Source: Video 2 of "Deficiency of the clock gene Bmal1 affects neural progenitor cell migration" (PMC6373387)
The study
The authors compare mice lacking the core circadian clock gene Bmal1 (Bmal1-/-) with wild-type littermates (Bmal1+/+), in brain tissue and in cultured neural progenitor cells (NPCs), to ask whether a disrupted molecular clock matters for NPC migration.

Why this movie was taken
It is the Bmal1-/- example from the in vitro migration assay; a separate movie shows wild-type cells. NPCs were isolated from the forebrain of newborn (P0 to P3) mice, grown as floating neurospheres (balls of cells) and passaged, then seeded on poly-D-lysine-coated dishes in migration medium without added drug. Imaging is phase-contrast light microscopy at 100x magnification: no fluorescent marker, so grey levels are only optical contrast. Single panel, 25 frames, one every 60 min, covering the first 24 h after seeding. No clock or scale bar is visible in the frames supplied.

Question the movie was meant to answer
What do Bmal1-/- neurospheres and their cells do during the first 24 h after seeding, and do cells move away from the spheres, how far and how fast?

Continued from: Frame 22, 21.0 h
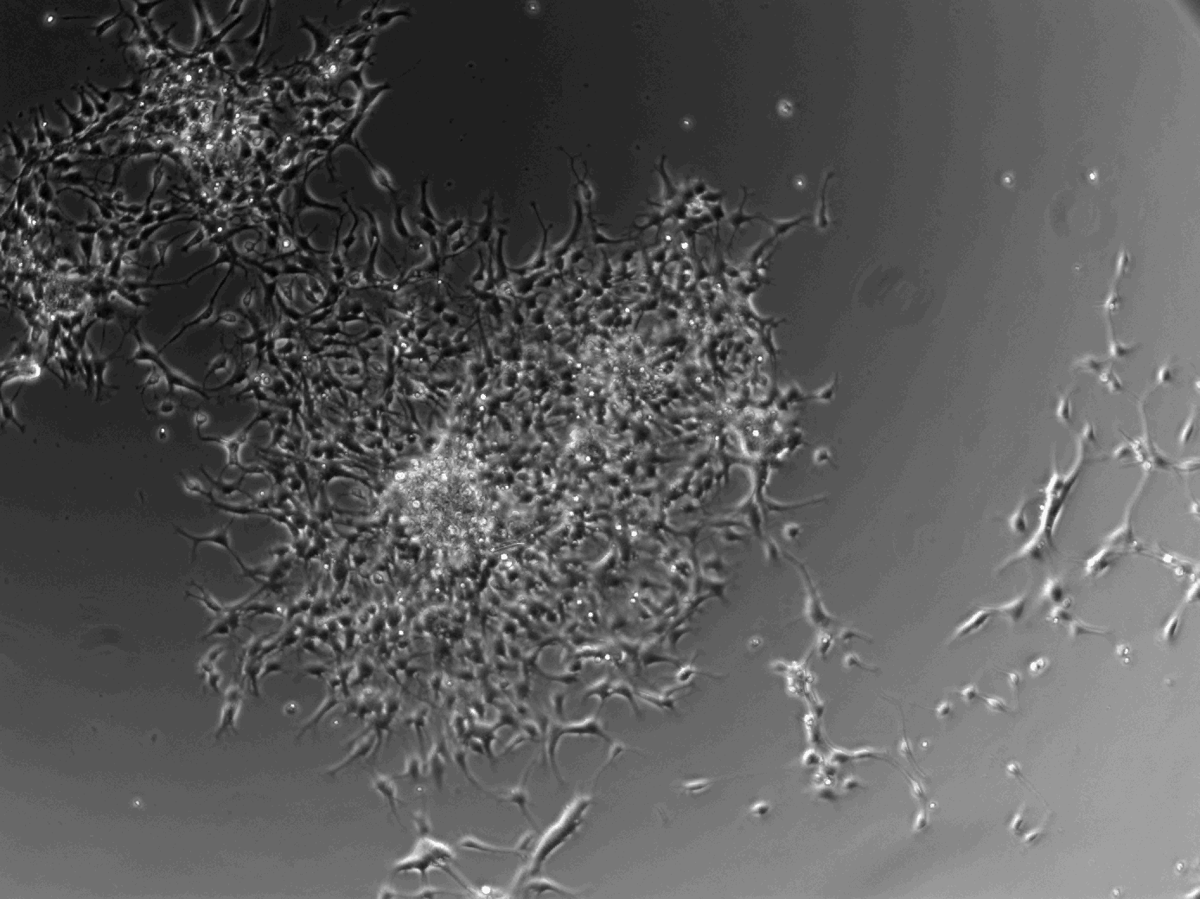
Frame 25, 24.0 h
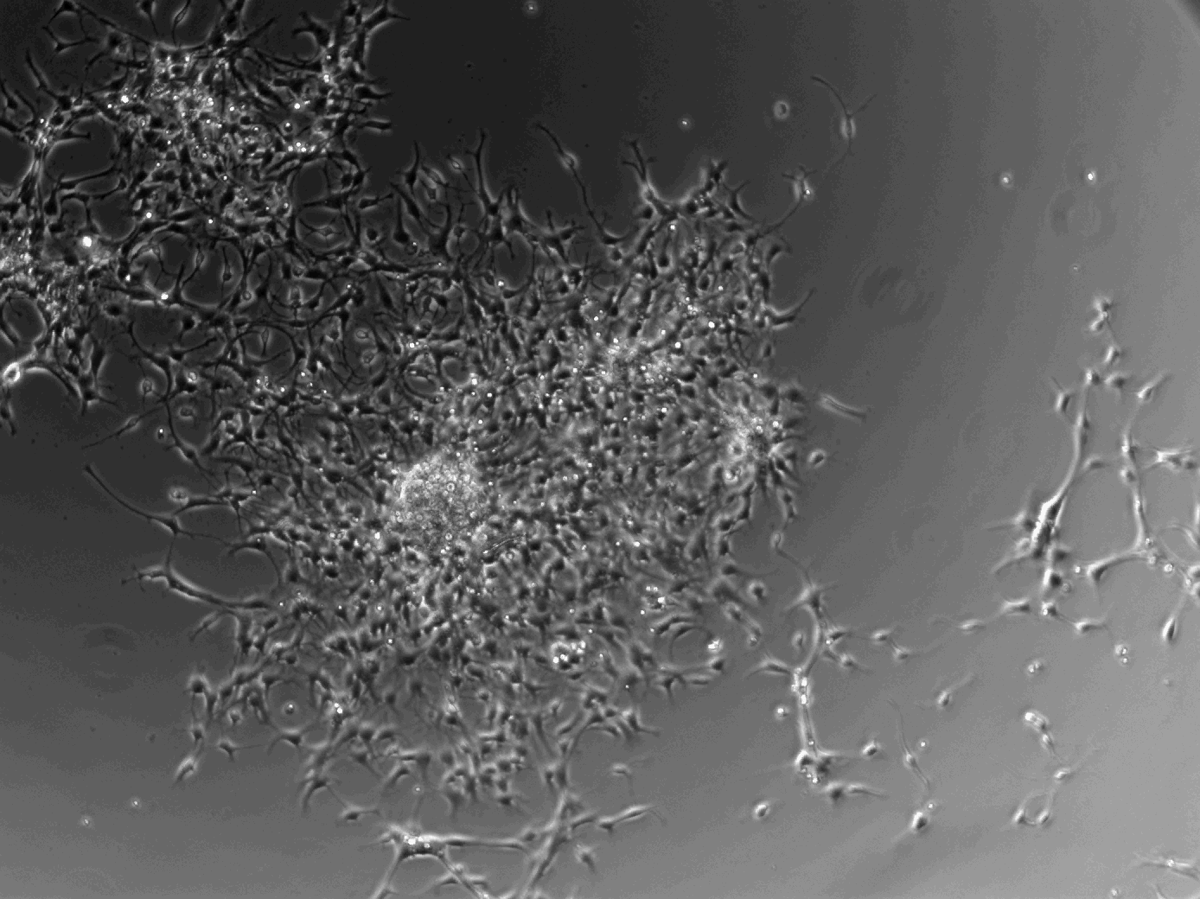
The Bmal1-/- progenitors finish the day still spreading as a connected network, while a few edge cells stretch farther outward. The leading tailed cell at the sheet's upper corner advances about one core diameter in 3 h, with a long process ahead and another cell trailing behind. On the opposite flank, edge cells extend long processes, and the lower skirt joins the cluster beneath it.

Contacts still turn over. The thick protrusion toward the dispersed clusters pulls back into a compact knot by 23 h and its link is lost, probably because contraction or cohesion outweighed adhesion; a thin chain of cells re-forms the link by 24 h. The retreat also leaves an elongated cell stranded beyond the edge, near several rounded ones, so breaking contacts can shed single cells. Meanwhile, a line of cells joins two dispersed clusters, and the corner tissue opens into a mesh.

The core rounds and persists, so some cells remain aggregated. Bright, beaded bodies appear in the lower sheet at 23–24 h; cell death is possible, but unproven without a marker.

Bmal1 loss thus permits migration over 24 h, mostly collective and short-range, with a few lone cells; whether it is impaired requires the wild-type comparison.

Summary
Neurospheres are balls of neural progenitors held together by cell-cell adhesion. On a sticky coating, substrate adhesion and traction compete with that cohesion. At 0 h, these Bmal1-/- spheres were compact, with a few rim processes. Most small clusters spread first and broke into separate cells or loose networks by 3–6 h, while larger spheres released only single rim cells, roughly eight of them free by 6 h and some stalled or reversed. From 5 to 9 h, the medium and corner spheres flattened rapidly, too fast for proliferation to explain, so spreading probably reflects adhesion and traction overcoming cohesion.

From 9 h, the largest sphere's skirt, the former star-shaped cluster and the medium sphere formed one sheet. The core shrank, mostly by 18 h, suggesting that it fed the sheet, but it persisted to 24 h. Edge cells became elongated and outward-pointing by 15 h. Spheres bridged from 14 h, forming a connected network by 18 h that reached the cluster below by about 21–22 h. Contacts kept forming and breaking. A few cells did escape alone, but most stayed within about one starting diameter of the largest sphere from the edge, and at least one appeared to rejoin.

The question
The movie partly answers the question. Bmal1-/- cells clearly leave their spheres: rim cells at 3–6 h, lone cells and the sheet at 9–12 h and the extended network at 18–24 h show this. The lower front ends nearly two starting diameters of the largest sphere from its early edge, advancing about a tenth of a diameter per hour after 6 h. Individual cells go faster, about a third of a diameter per hour at 2–3 h and again at 8–11 h. Most movement is collective, and sphere drift and merging blur each cell's origin. Without a scale bar, absolute speeds are unavailable.

The study's wild-type movie looks different. There, the large sphere stays compact until about 9–10 h, then sheds a radial halo in which many elongated cells are separated by open space, rather than the dense sheet seen here. Loss of Bmal1 could therefore favour earlier but more cohesive spreading. However, the wild-type field has fewer and smaller spheres, so crowding and sphere fusion could also explain the difference. One unmatched movie per genotype cannot show whether migration is impaired; that needs replicates with matched sphere size and density.

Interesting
1. Spheres spread abruptly after a delay (5–9 h), and one small sphere waited until about 9–10 h. This could be a threshold where traction exceeds cohesion, with size not the only control. The delay is clear, and the wild-type movie shows one too; the cause is a guess. Test by varying coating density, or perturbing cadherins or myosin, in both genotypes.

2. Neighbouring tissues reach toward each other and join (14–24 h), and the largest sphere shifts as contact forms at 4–6 h. Attraction, tension or chance could explain this; confidence in guidance is low. Test with spheres at controlled spacings, measuring protrusion angles, and with traction-force imaging or laser cutting of bridges.

3. Escape is often incomplete or reversed: a leading cell retreats by 5 h, another stays tethered at 15 h, a cell that detached by 9 h appears to join a chain at 18 h, and a protrusion retracts by 23 h. Cohesion or poor rear release could limit dispersal. The stalls and retreats are fairly certain, but any link to BMAL1 is unknown. In other cells BMAL1 does affect the cytoskeleton, though in opposite directions: with CLOCK it raises RHOA and F-actin in cancer cells (PMC6172197), whereas its loss raises active RhoA in macrophages (PMC6983378). Test by labelling sparse cells and tracking them in both genotypes, with BMAL1 re-expression.

